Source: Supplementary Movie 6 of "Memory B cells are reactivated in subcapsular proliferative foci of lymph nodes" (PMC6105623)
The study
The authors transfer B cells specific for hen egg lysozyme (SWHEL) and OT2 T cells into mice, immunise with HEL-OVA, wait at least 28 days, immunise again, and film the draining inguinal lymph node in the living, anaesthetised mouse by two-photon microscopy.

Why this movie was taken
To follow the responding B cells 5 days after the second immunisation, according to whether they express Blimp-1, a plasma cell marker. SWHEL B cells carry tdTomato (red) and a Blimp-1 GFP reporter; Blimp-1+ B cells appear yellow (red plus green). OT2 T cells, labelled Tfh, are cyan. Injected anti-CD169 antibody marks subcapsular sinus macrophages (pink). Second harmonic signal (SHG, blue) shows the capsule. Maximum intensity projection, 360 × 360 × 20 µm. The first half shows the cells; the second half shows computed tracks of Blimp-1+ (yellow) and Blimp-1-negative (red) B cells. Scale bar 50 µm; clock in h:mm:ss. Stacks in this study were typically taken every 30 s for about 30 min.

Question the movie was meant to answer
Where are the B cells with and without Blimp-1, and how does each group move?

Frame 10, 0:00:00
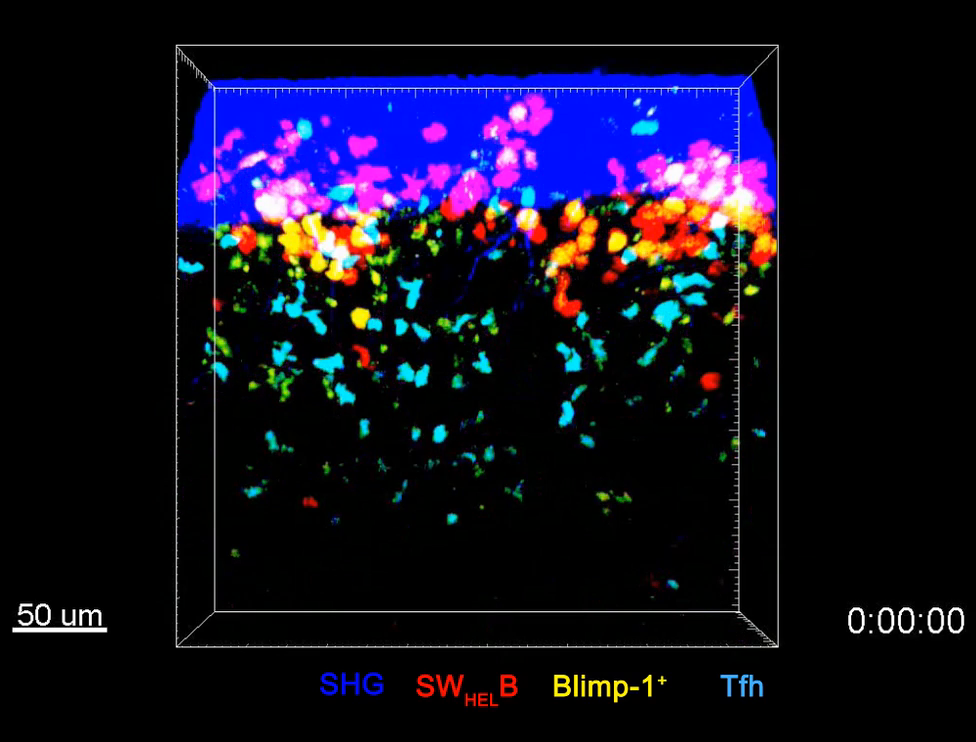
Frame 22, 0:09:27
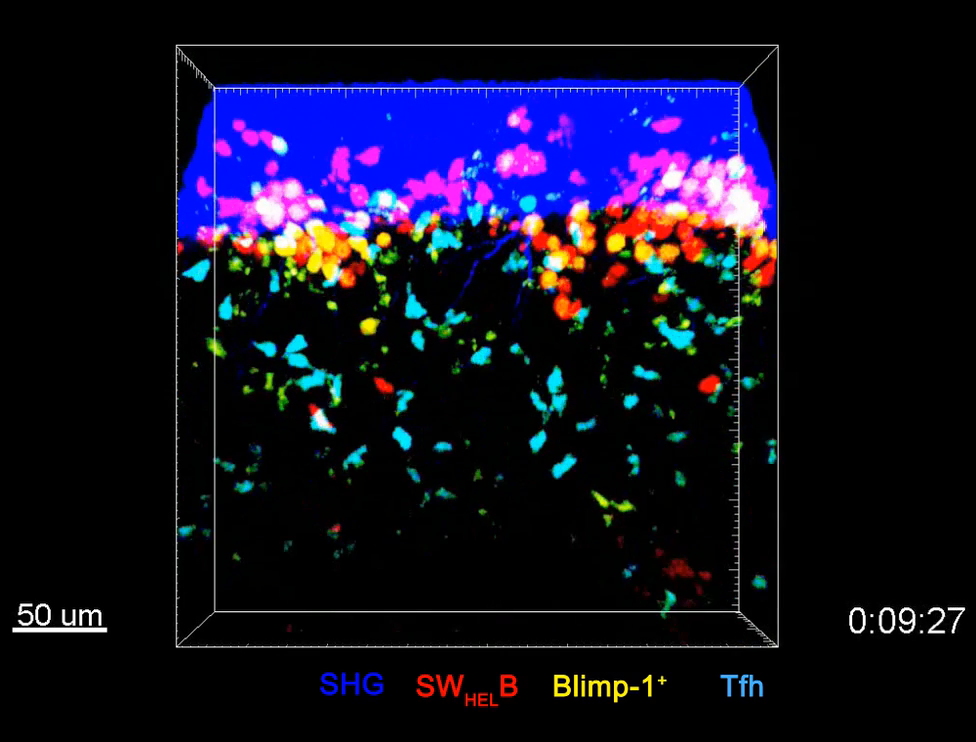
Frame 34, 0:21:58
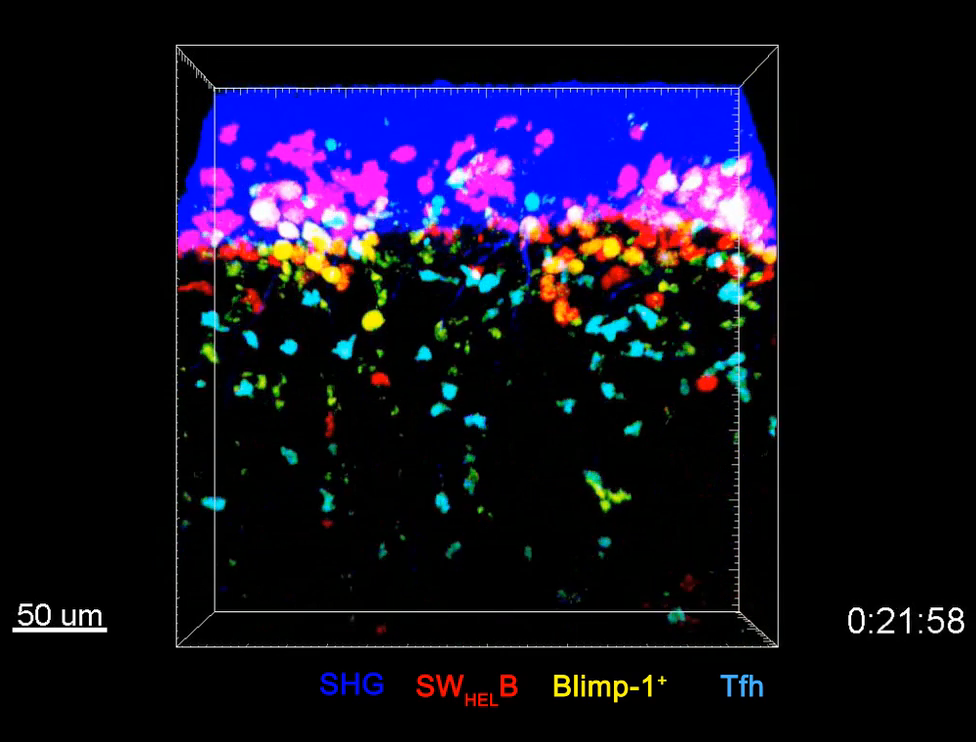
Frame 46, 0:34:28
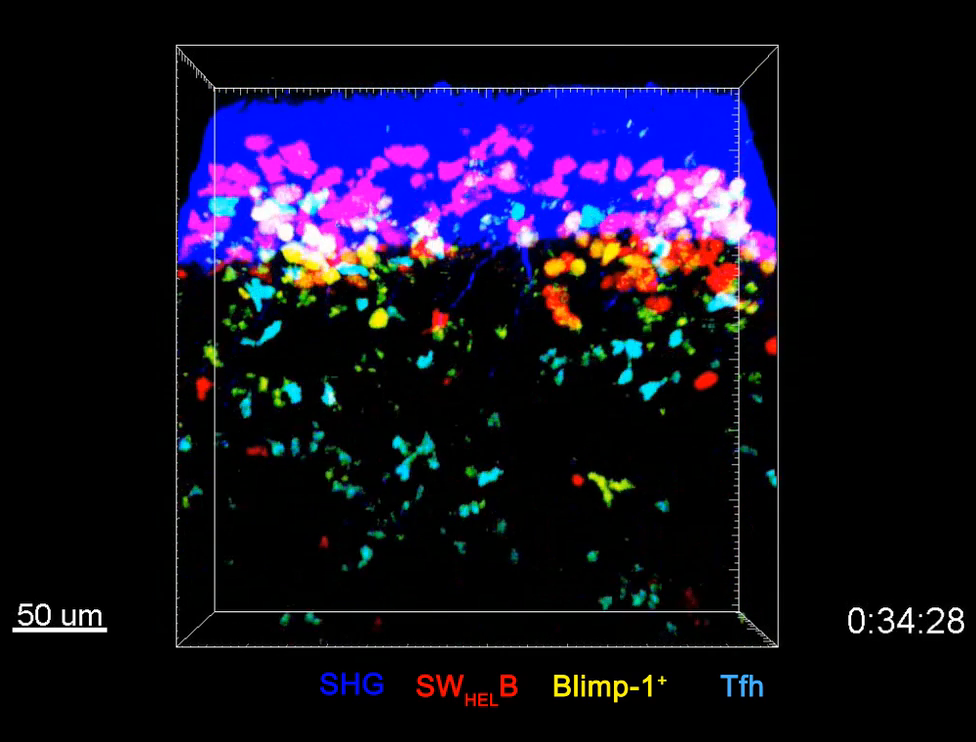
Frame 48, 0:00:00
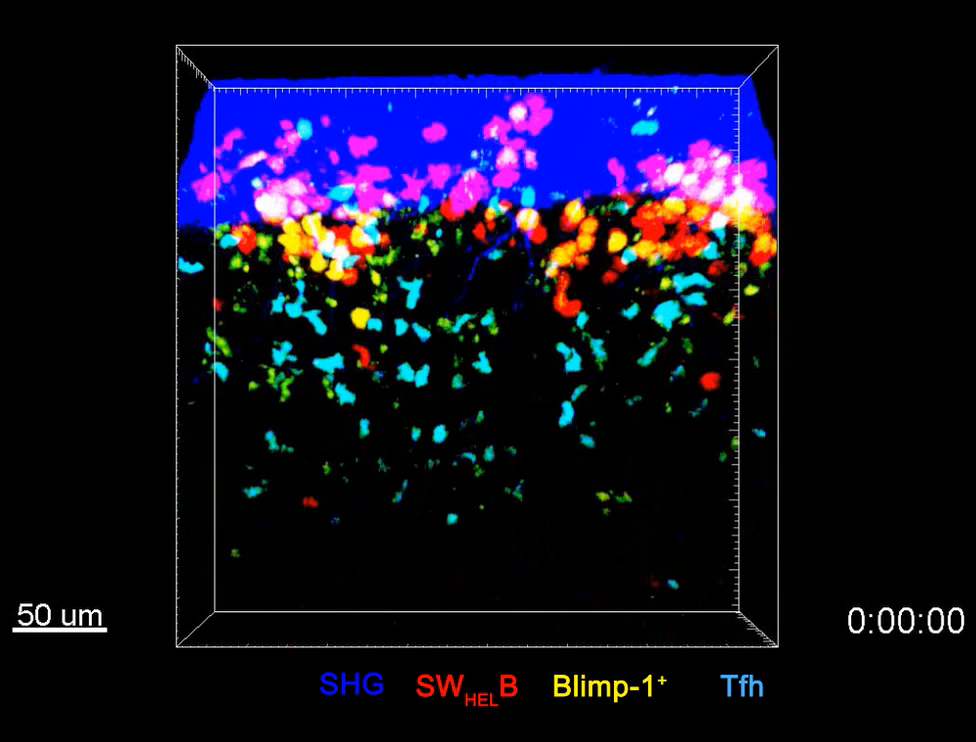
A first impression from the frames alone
A rounded OT2 T cell appears parked against an anchored Blimp-1+ cell while other T cells move. In most sampled frames from the start to about 30 min, a rounded T cell-channel body lies about one cell diameter from the Blimp-1+ cell at the collagen fork. Other OT2 cells change shape and place, so this would be far longer than the deep contacts of about one to eight minutes. The notes did not describe it. A lasting T cell–plasmablast pair could provide help or cytokine, or the T cell could be held by the same structure (inference). Identity between frames about 1 min apart is assumed, and neighbouring T cells make the last minutes ambiguous.

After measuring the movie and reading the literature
One T cell stays put beneath the capsule
One rounded T cell stayed in almost the same place near the lymph node capsule for about half an hour while other T cells moved, and for about the first 17 minutes it lay close to a plasma-type B cell, but the two then drew apart, so a lasting pair is not shown.

The tests that would prove a lasting pair, depth, viability and membrane contact, cannot be run on this projection, and the one that could be run, whether the cells stay together, fails after about 17 minutes.

Five days after a recall immunisation, one rounded T cell lies under the capsule beside a Blimp-1+ B cell at a fork of collagen. The T cell really stays. The T-colour mask is positive at its centre in 94% of frames 14-46; nowhere else in the field exceeds 39%. It could be followed in 30 of 33 frames; in 39-41 crawling T cells touch it. It is rounder than most T cells. With the blue capsule hidden it is bright green, like the T cell channel, so green autofluorescence over blue is unlikely.

The pair is less secure. The edge gap is 6 px or less in 17 of 18 frames 14-31, close enough for contact in a blurred projection, and this is longer than the contacts of a few minutes that the paper plots. But it is above 6 px in all 12 measured frames 32-46, reaching 17 px, roughly 9-12 um. By frame 38 the Blimp-1+ cell had moved 13-15 px while the T cell, speckle and collagen moved 4-5 px. By frame 44 other Blimp-1+ cells had shifted as much as 9-16 px, so uneven tissue sliding may add to the separation.

Nearness needs no special cause: 35 of 48 other T-body instances in the capsule band were equally close to Blimp-1 colour, although this does not test duration. A still T cell beside a nearly still B cell would look paired without being bound (inference). At time zero the T cell sits in a gap of the CD169 meshwork. It may be held by the sinus, or dying; which is untested.

The nearest paper is PMC7048855, where activated CD4 T cells arrest in the subcapsular sinus sieve. What is left is one T cell still for half an hour in a recall response. The source paper shows B cell tracks for this field, a day 3 still of Blimp-1+ and Tfh cells and pooled Tfh motility; I found no mention of this cell. Movies 4 and 5 gave 0 of 2, but do not label Blimp-1. The still T cell is confirmed; the lasting T cell-plasmablast pair is not.

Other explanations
1. Real T cell-plasmablast contact for the first ~17 min, then release: about 16%. For: 17 of 18 frames 14-31 within 6 px. Against: nearness common by chance (35 of 48); 0 of 12 later frames; projection only.
2. Dead or dying OT2 cell (part of the 65%, perhaps a third of it). For: round, no shape change, passed by crawling T cells. Against: not shrunken (170-210 px; other T bodies median 138); colour steady but saturated.
3. Autofluorescent or GFP-only body reading as cyan over blue SHG: about 10%. For: green over blue gives cyan, static speckles adjoin it; slight red (r/g 0.02-0.07 against 0 at frame 56 in other T cells), perhaps from track lines. Against: bright green (38,209,9) in the replay without SHG, smooth; speckle dimmer and patchy.
4. Several T cells replacing each other: about 5%. Against: same place and size in 30 of 33 frames; ambiguous in 39-41 and 47.
5. Arrest on a CD169+ macrophage: about 4%. CD169 is shown only at time zero.

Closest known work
Nearest: PMC7048855 (opened in passages): activated CD4 T cells, OTII included, arriving in lymph arrest mechanically in the subcapsular sinus, whose collagen strands form a 3D sieve, then crawl. Same: still, activated OTII cell at the sinus beside strands. Differs: injected cells, popliteal node, primary setting, no plasma cells. Left as new: one cell still for ~30 min in a recall response beside a Blimp-1+ cell, cause unknown.
PMC8528402 (opened in passages): T-B conjugates at the T zone-follicle border last tens of minutes to hours and are mobile, B cell leading. Differs: here the T body is static and does not follow.
PMC5881458 (opened in passages): plasmablasts at the GC-T zone interface, Tfh IL-21, intravital tracks; no parked T cell partner in passages read.
PMC6105623 (source, opened in passages): brief T-B contacts.
PMC4356730 (abstract only): plasmablasts induce human Tfh through IL-6; not imaging.

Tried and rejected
- Drift or repeated frames as the cause of stillness: rejected; frames 14-47 all differ, other T cells move, body compared with speckle and strand.
- Many stationary T cells: rejected; next persistence 0.39.
- Second half as a repeat: rejected; same recording.
- First tracking of speckle and strand was weak late; repeated with a restricted search, correlations still 0.5-0.78 in frames 42-46, so late drift is good only to a few px.
- That the Blimp-1+ cell alone moved: narrowed after tracking 25 Blimp-1 colour components; some are merged cells or badly tracked, and several shifted as much by frame 44.
- Chance nearness first estimated at 45% of the band, repeated on capsule-side rows and with other T bodies. The colour mask there also includes merged clusters, so 35 of 48 may be too high.
- Six of the searches looked for long plasma cell-T cell contacts or sinus T cells; no direct match to a lasting plasma cell-T cell pair.

